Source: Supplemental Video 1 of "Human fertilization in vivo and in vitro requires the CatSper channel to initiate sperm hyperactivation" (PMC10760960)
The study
The authors screen semen samples from almost 2,300 men with a motility-based test of CatSper, a sperm-specific calcium channel made of many subunits. They look for gene variants in men whose sperm fail the test, and examine these men's semen, sperm swimming, flagellar beat and fertility treatment.

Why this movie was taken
It accompanies the clinical semen analysis (sperm number, motility and morphology) of patients with a homozygous deletion of CATSPER2, which encodes a pore-forming subunit of the channel. It is a representative video of the ejaculate of one such patient; which patient is not stated. It is a single grey-scale light-microscopy view with no fluorescent marker, no added stimulus mentioned and no control panel alongside. The file has 201 frames of 768 by 768 pixels. Frame interval, magnification, scale, temperature and any dilution of the sample are not given for this movie, and no clock or scale bar is visible in the first and last frames.

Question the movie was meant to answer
What do the sperm in the ejaculate of a man lacking CATSPER2 look like, in number, form and movement?

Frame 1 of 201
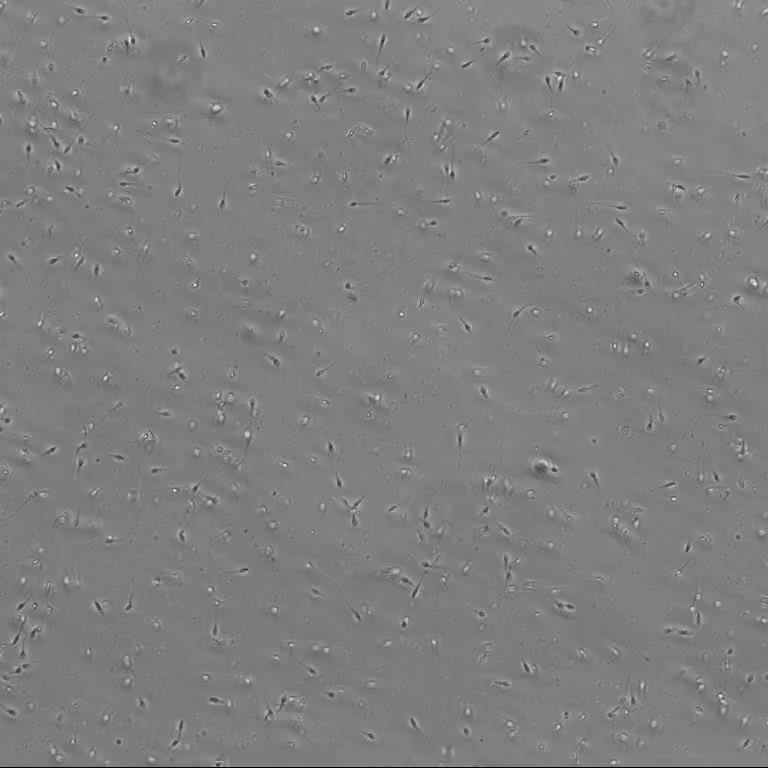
These are ejaculated human sperm, each a motile cell that carries a compact, DNA-packed head on one flagellum, with mitochondria wrapped around the midpiece. Dynein motors burning ATP slide the axoneme's microtubules to drive the basic beat. In other work, CatSper sits in the flagellar membrane and admits calcium when the cytoplasm turns alkaline, the membrane depolarises or, in human sperm, progesterone arrives; the calcium shifts the beat toward the strong, asymmetric hyperactivated strokes needed to get through the egg coat. This man lacks CATSPER2, so his sperm should have no working channel. The movie asks whether sperm production, form and basic swimming survive without it; with no stimulus mentioned, it does not test hyperactivation.

Spermatogenesis has clearly run to completion: hundreds of cells fill the field, and many in focus show a smooth, tapered head with a single thin tail. Bright, haloed heads are probably sperm at other depths or tilted on edge, so fine defects cannot be scored. The cells point in all directions, mostly singly, with a few close groups that may be chance overlap and some rounder bodies or debris. One still frame cannot show which flagella are beating; motility must come from later frames.

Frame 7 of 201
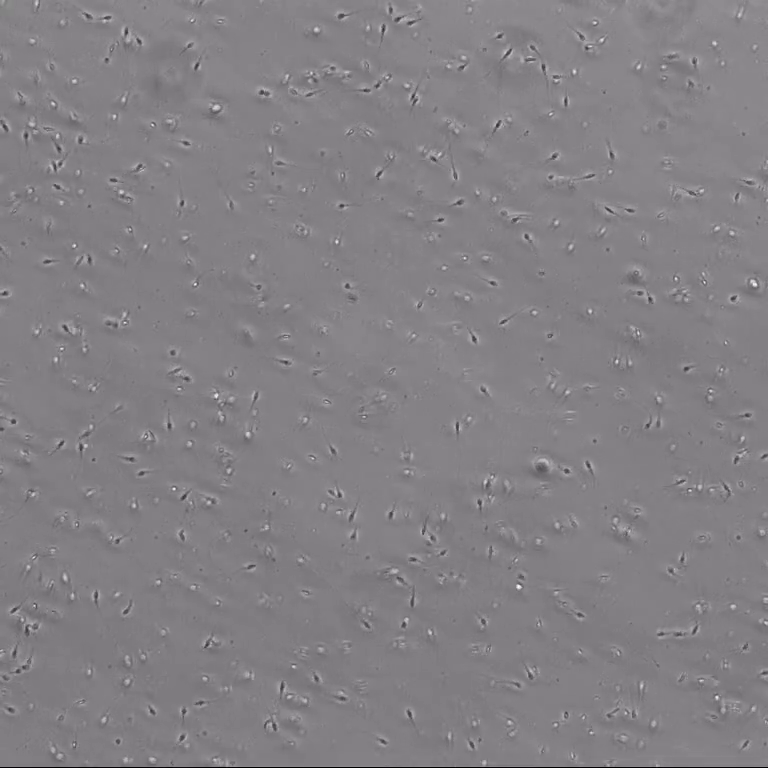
The sperm are swimming, so the basic dynein-driven beat runs without CATSPER2. Over these frames many cells advance head-first, several by about a head length or more. Neighbours travel in opposite directions, which rules out bulk drift and points to thrust from each cell's own flagellum. This fits other work showing that CatSper modulates the beat and is not its motor.

Steering is also visible: one sperm swings its head from sideways to nearly perpendicular while barely advancing, then holds the new heading. An asymmetric beat, rolling or a brush with a neighbour or the chamber surface could cause this, so it is not evidence of hyperactivation.

Other sperm keep their place and orientation, as does a large round body that is probably not a sperm. The sample is therefore mixed, with progressive, weakly moving and apparently immotile cells, as in most ejaculates. With the frame interval unknown, speed and beat frequency cannot be given.

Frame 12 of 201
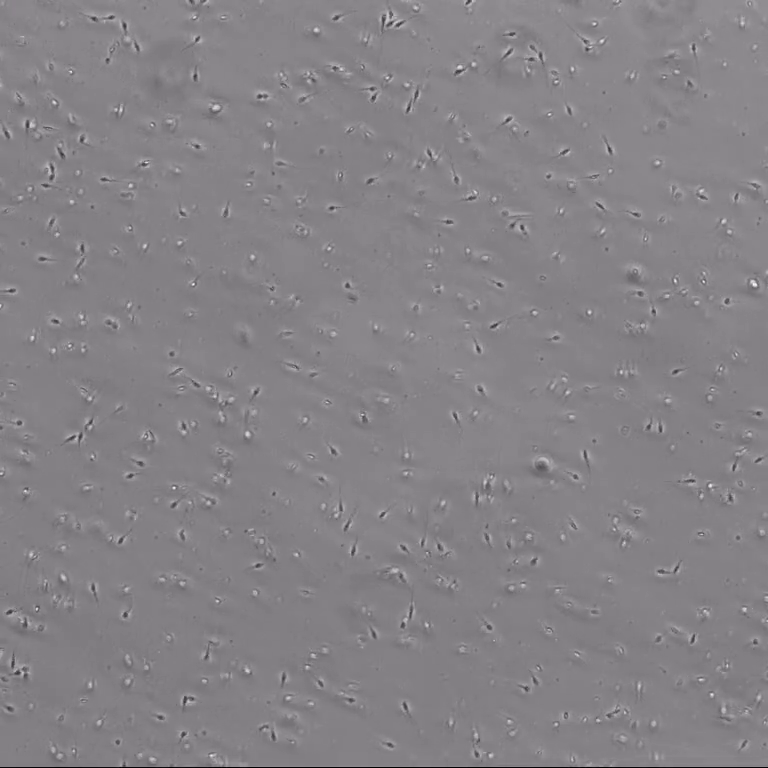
The sperm keep converting flagellar bending into sustained forward travel. Tracked through the interval, several cells hold a roughly steady course and advance head-first, by about a head length or so, with the tail trailing. One of these swimmers rocks its head from upright to tilted and back more than once while still progressing. A beating flagellum would do this, because the free head yaws or rolls against each stroke, but the frames are too sparse to follow single beats. Without a working CatSper channel, the resting beat cycle is probably still running on dynein and ATP.

Two sperm lying side by side separate in nearly opposite directions, and a short row of heads lower in the field breaks up. These groupings were therefore chance encounters between swimmers rather than adhesion, as suspected earlier. Some sperm and the large round body still do not travel, so motility remains mixed.

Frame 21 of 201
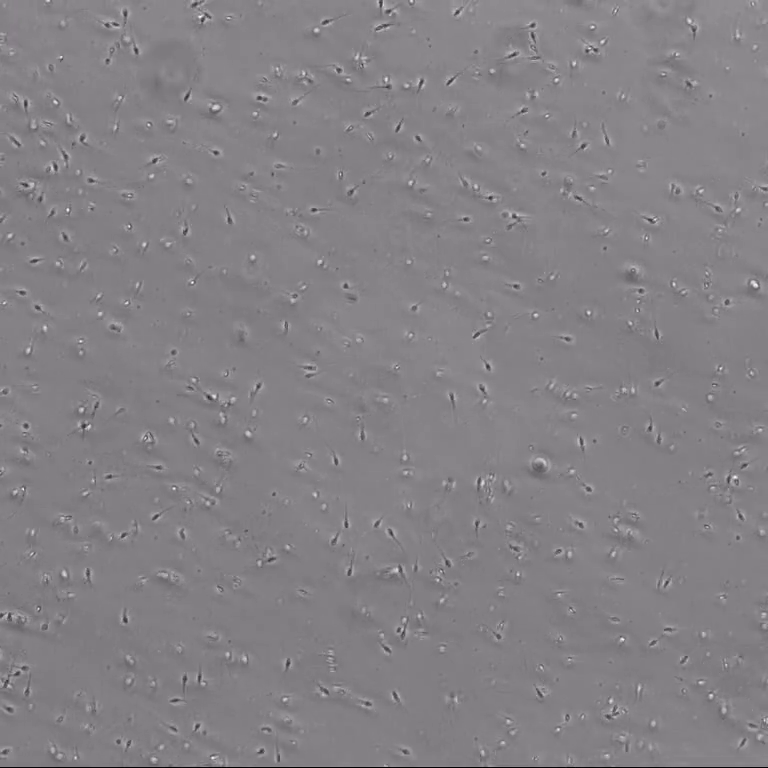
The sperm keep swimming progressively, with no visible loss of drive in this interval. Two cells above the middle of the field move head-first in nearly opposite directions, each by more than a head length. Another advances a similar distance upward, while the large round body and some sperm stay put. Self-propulsion therefore persists without bulk flow, probably still on the basic dynein-driven beat.

Close neighbours can keep swimming without holding each other. Two sperm below and to the right of the round body begin with their heads at a steep angle. One travels nearly two head lengths along its own heading. The other gains only about one and swings its head abruptly, so that for a few frames the two lie almost parallel, side by side. Stroke-driven yaw, a brush between the cells or flow from the neighbour's flagellum could turn it without a change in calcium signalling, so this is not a sign of hyperactivation. Because the steadier cell is not visibly slowed, nothing here indicates that the pair is tethered.

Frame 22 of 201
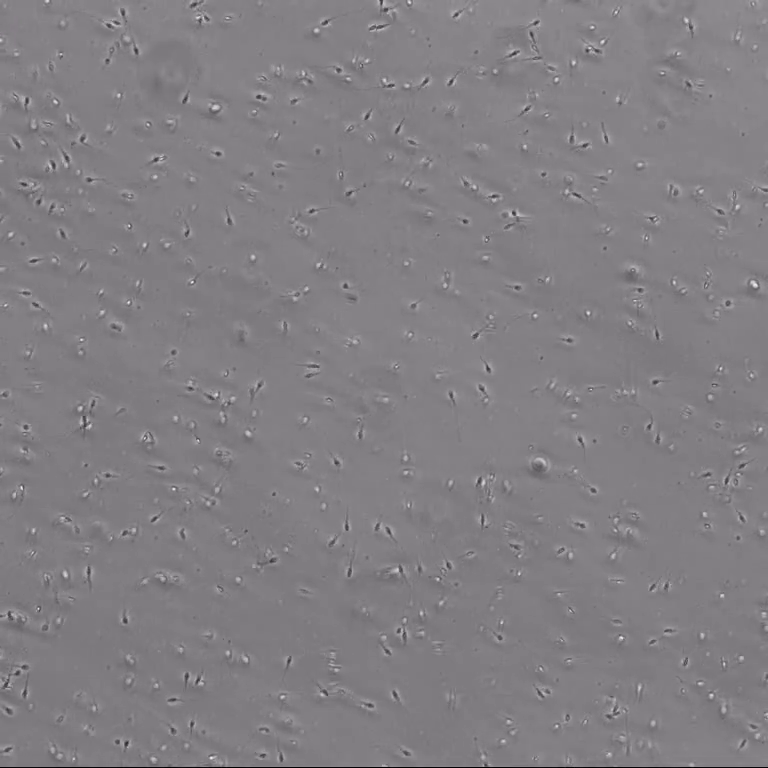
The sperm take too short a step between two consecutive frames for motility to be judged, but a few heads swing clearly. Most swimmers advance only about a fifth of a head length and turn by less than about 15 degrees. In the upper right of the field, one sperm beside two upright neighbours turns its head from oblique to nearly horizontal with almost no advance. Further down, another swings by a similar angle while its head shifts only slightly. Each stroke pushes a free head sideways, so these are probably single-beat yaws or rolls. A real turn would look the same until later frames show whether the heads swing back.

A few sperm also creep head-first by less than about a head length, including one moving away from the large round body, which stays put. Neighbours that barely move in one step may still be good swimmers, so this step neither adds to nor weakens the case for mixed motility, and nothing here bears on hyperactivation.

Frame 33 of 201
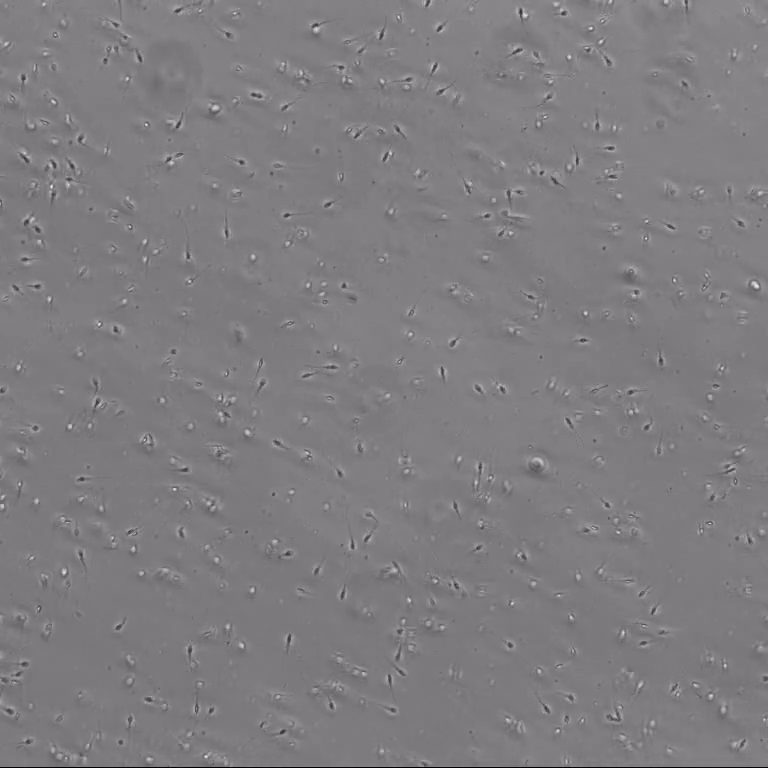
The sperm are turning their beat into sustained travel, and thrust differs from cell to cell. On the left side of the field, two neighbours swim side by side in the same direction with tails trailing. One gains about two head lengths, the other only about one. Further down, a third sperm covers a similar distance on an oblique, nearly opposite path. Since all share one sample, this unevenness probably reflects differences in energy supply, flagellar beat or surface contact. It is ordinary in ejaculates and cannot be ascribed to CATSPER2 loss without a control.

Two other sperm come together, overlap, then separate along their length, and a nearby near-parallel pair slide past one another without binding. This adds to the evidence that most close groups are chance encounters. The large round body and several heads stay in place, so drift cannot explain the travel. No swimmer followed here visibly shifts into vigorous, erratic swimming, though the sampling is too sparse to resolve beat shape.

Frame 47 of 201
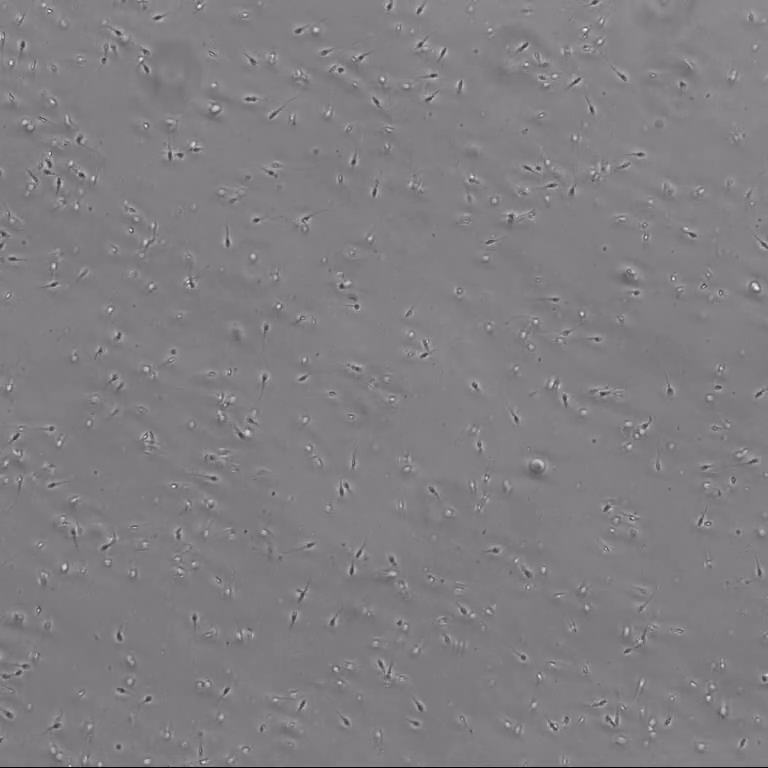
The sperm are still driving themselves forward, and the contrast between cells sharing the same spot is now clear. Left of centre, two sperm start nearly head to tail. The leader swims steadily away by several head lengths, while the follower gains less than one and turns upright. The surrounding fluid is common to both, so the difference probably lies in their own beat, energy supply or grip on a surface.

Higher up, another sperm rocks its head to either side of its heading while barely advancing. This reversal supports the earlier idea that many brief swings are stroke-driven yaw or roll, not real turns. A neighbour with its tail trailing swims onto a nearly stationary cell and stays overlapped; whether they stick is unknown.

The large round body has not moved. Progressive swimming therefore persists across this interval without CATSPER2, with no sign of the population slowing or changing its swimming mode.

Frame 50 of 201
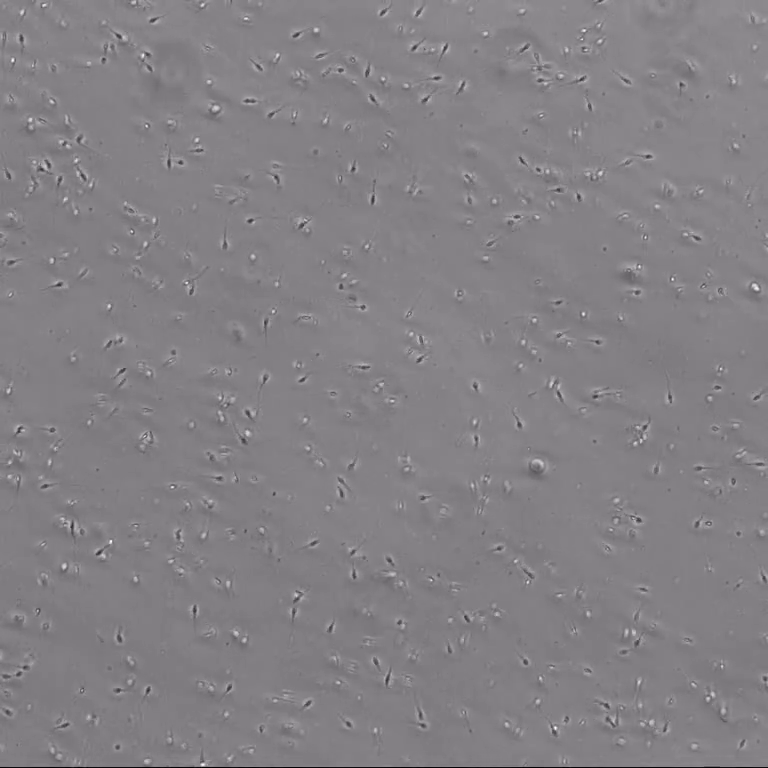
The sperm keep turning tail bending into short, independent advances. Left of centre, one sperm moves head-first by about a head length or more toward a neighbour that barely shifts. Further down, two close cells creep in roughly opposite directions, the lower one trailing a long, extended tail. Each flagellum is therefore supplying its own thrust, probably from dynein sliding that needs no working CatSper.

Higher up, a sperm emerges from an overlapped group, and its trailing tail becomes clear as its head slides past the others. It was therefore crossing them or only loosely touching, not firmly stuck.

A sperm near the opposite-moving pair holds its place, with the tail keeping almost the same gentle curve in every step. It is probably immotile or very weak, although a beat sampled at similar phases could look alike. The mixed motility persists, and these few steps cannot show whether any beat is hyperactivated.

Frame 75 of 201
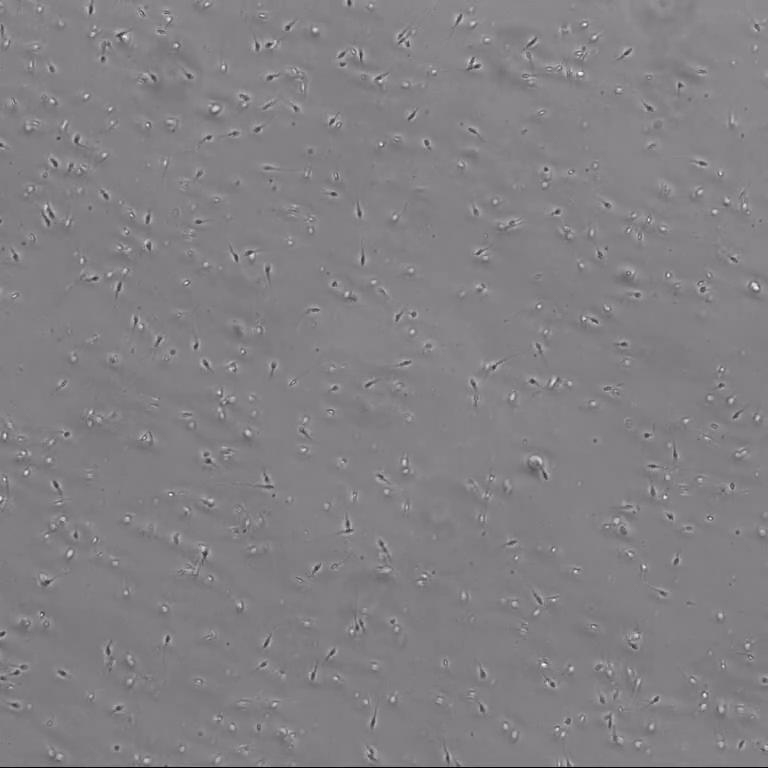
Several sperm are converting their beat into sustained, nearly straight swimming, so propulsion without working CatSper lasts through many sampled steps. In the left half of the field, one cell travels head-first with its tail trailing by roughly five head lengths, at a fairly even pace. Another covers a similar distance at nearly right angles, leaving behind a small round body that stays put. Successive strokes probably push almost equally to each side, or rolling cancels their asymmetry. Such paths argue against hyperactivation in these cells, which typically makes human sperm thrash and veer; with no stimulus mentioned, the absence is not a test of channel loss.

A slower, upright sperm nearby gains only one to two head lengths, while a faster one approaches and ends beside it. This again points to cell-to-cell differences in thrust or surface drag. Another sperm swims straight up to the large round body, crosses its face and emerges on the far side, where its head now lies at the edge. It keeps its pace of nearly a quarter of a head length per frame throughout, so it is probably passing above or below the body rather than attaching.

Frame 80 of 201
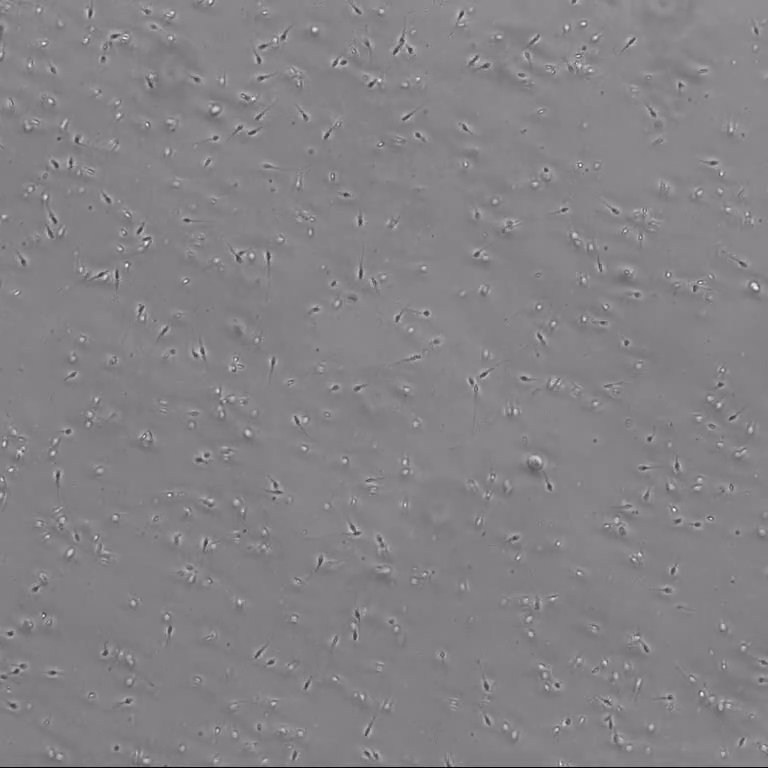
The sperm keep swimming on their own thrust, including the one that has just crossed the large round body. It moves away head-first by about a head length at the pace it had before contact, while the body stays put, so its head is not stuck and no drag on it is evident. The tail still reaches back toward the body, so a loose contact there cannot be fully excluded.

In the upper half, left of the midline, one sperm climbs head-first by more than a head length with its tail trailing almost straight behind it. Another, nearer the midline, descends a similar distance. Below and to the left of them, two sperm creep in opposite directions until they lie side by side. Opposed travel with trailing tails again indicates flagellar thrust, probably from a basic dynein-driven beat that does not need CatSper.

Most sperm that can be followed travel, and a minority hardly move. Motility remains mixed, and no sperm followed here switches to vigorous thrashing, although beat shape is not resolved.

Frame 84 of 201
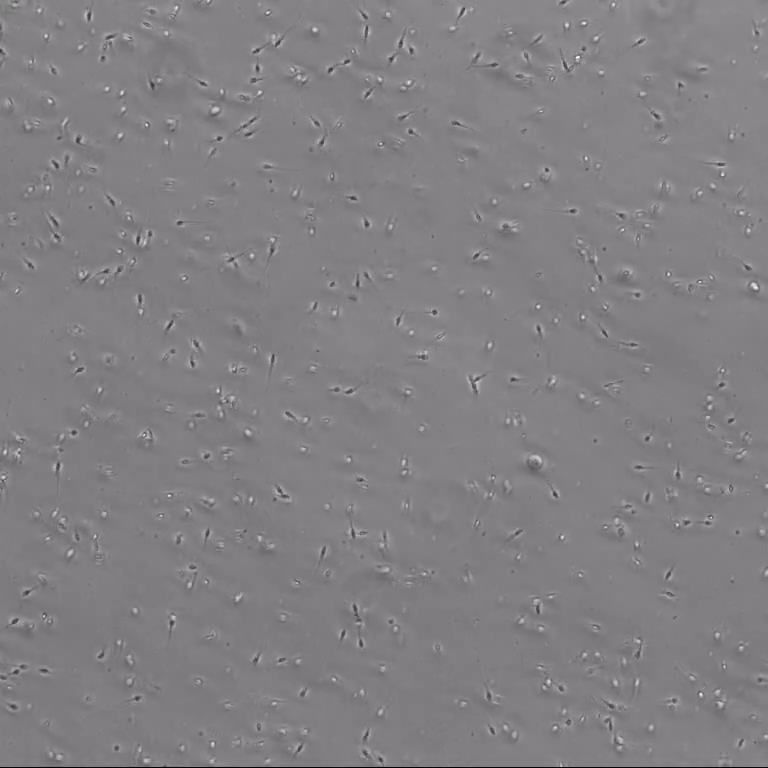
The sperm are splitting flagellar force between travel and head swing, with no change in swimming mode. Right of the midline, above the large round body, one sperm advances rightward and another lower down advances leftward. Each gains about a head length with its tail trailing, so each supplies its own thrust. The sperm leaving the round body gains about another head length while the body stays put. This makes a firm hold on its tail less likely, though the faint tail tip cannot be followed.

Left of centre, one cell pulls away from a nearly stationary neighbour, its tail stretched back toward it. Two others slide from side by side to nearly head to tail, another pairing without lasting alignment. Further down, a sperm rocks from tilted to upright, back to oblique and upright again with little advance. This is probably stroke-driven yaw or roll, continuing without working CatSper; it does not show hyperactivation.

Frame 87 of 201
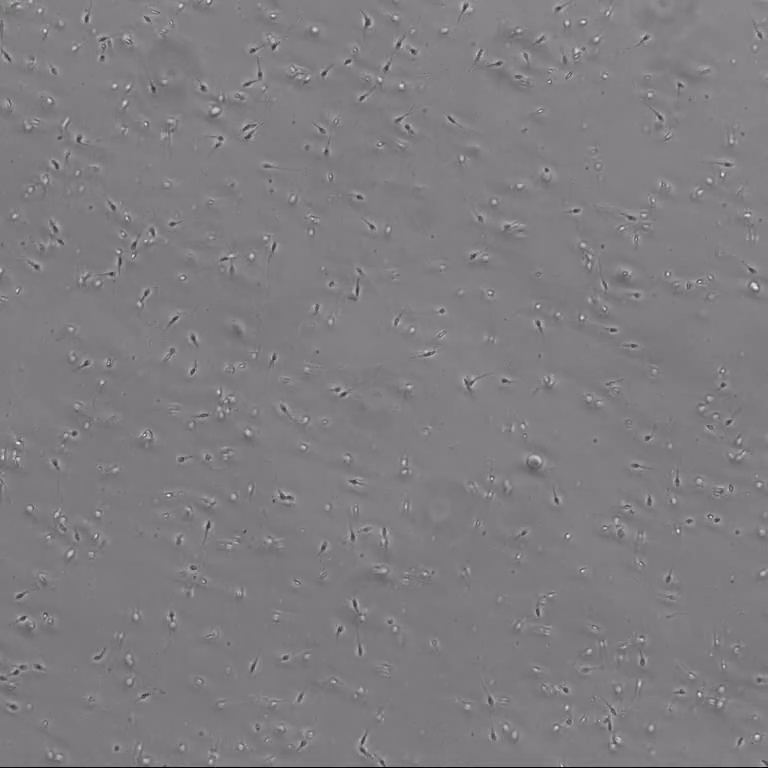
The sperm are taking only a few strokes' worth of travel here, and the swimming mode is unchanged. In the lower left of the field, three cells creep upward head-first by roughly half a head length each. A fourth beside them moves the other way by a similar amount, so each flagellum is again supplying its own thrust.

One climber slides past a small bright body without stopping. Its tail is plain at first, drops from view, returns and then fades, as expected if the flagellum beats through the focal plane, although blur or defocus could do the same. Several of these heads also tilt as they advance, probably through stroke-driven yaw or roll.

Left of centre, two close sperm draw apart in opposite directions, another encounter without lasting adhesion. The sperm leaving the large round body gains about half a head length and turns more upright, which further weakens the idea of a firm tail attachment.

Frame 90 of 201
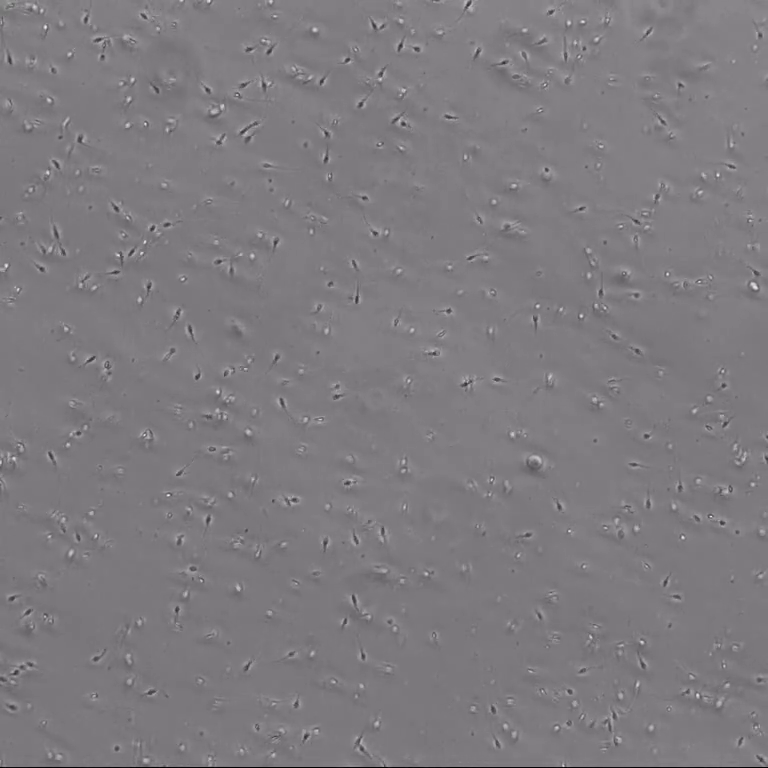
The sperm are still swimming on their own thrust, and one cell shows how steering and rolling may combine. In the lower left of the field, a sperm swings its head from nearly horizontal to steeply oblique in one step, then holds that heading while advancing by about a head length, its tail drawn out behind. Its head turns pale and hollow-looking, then dark again. The flat human sperm head would do this if the cell rolled about its long axis, though a small change in depth would look similar. Rolling needs no working CatSper in principle, but too few steps are sampled here to give a rate.

Above it, the pair seen separating earlier keeps moving apart in opposite directions, with no sign of a tether. The sperm leaving the large round body gains about half a head length and tilts back from upright, so its recent turn was probably yaw rather than a new course. No cell followed here changes to vigorous thrashing.

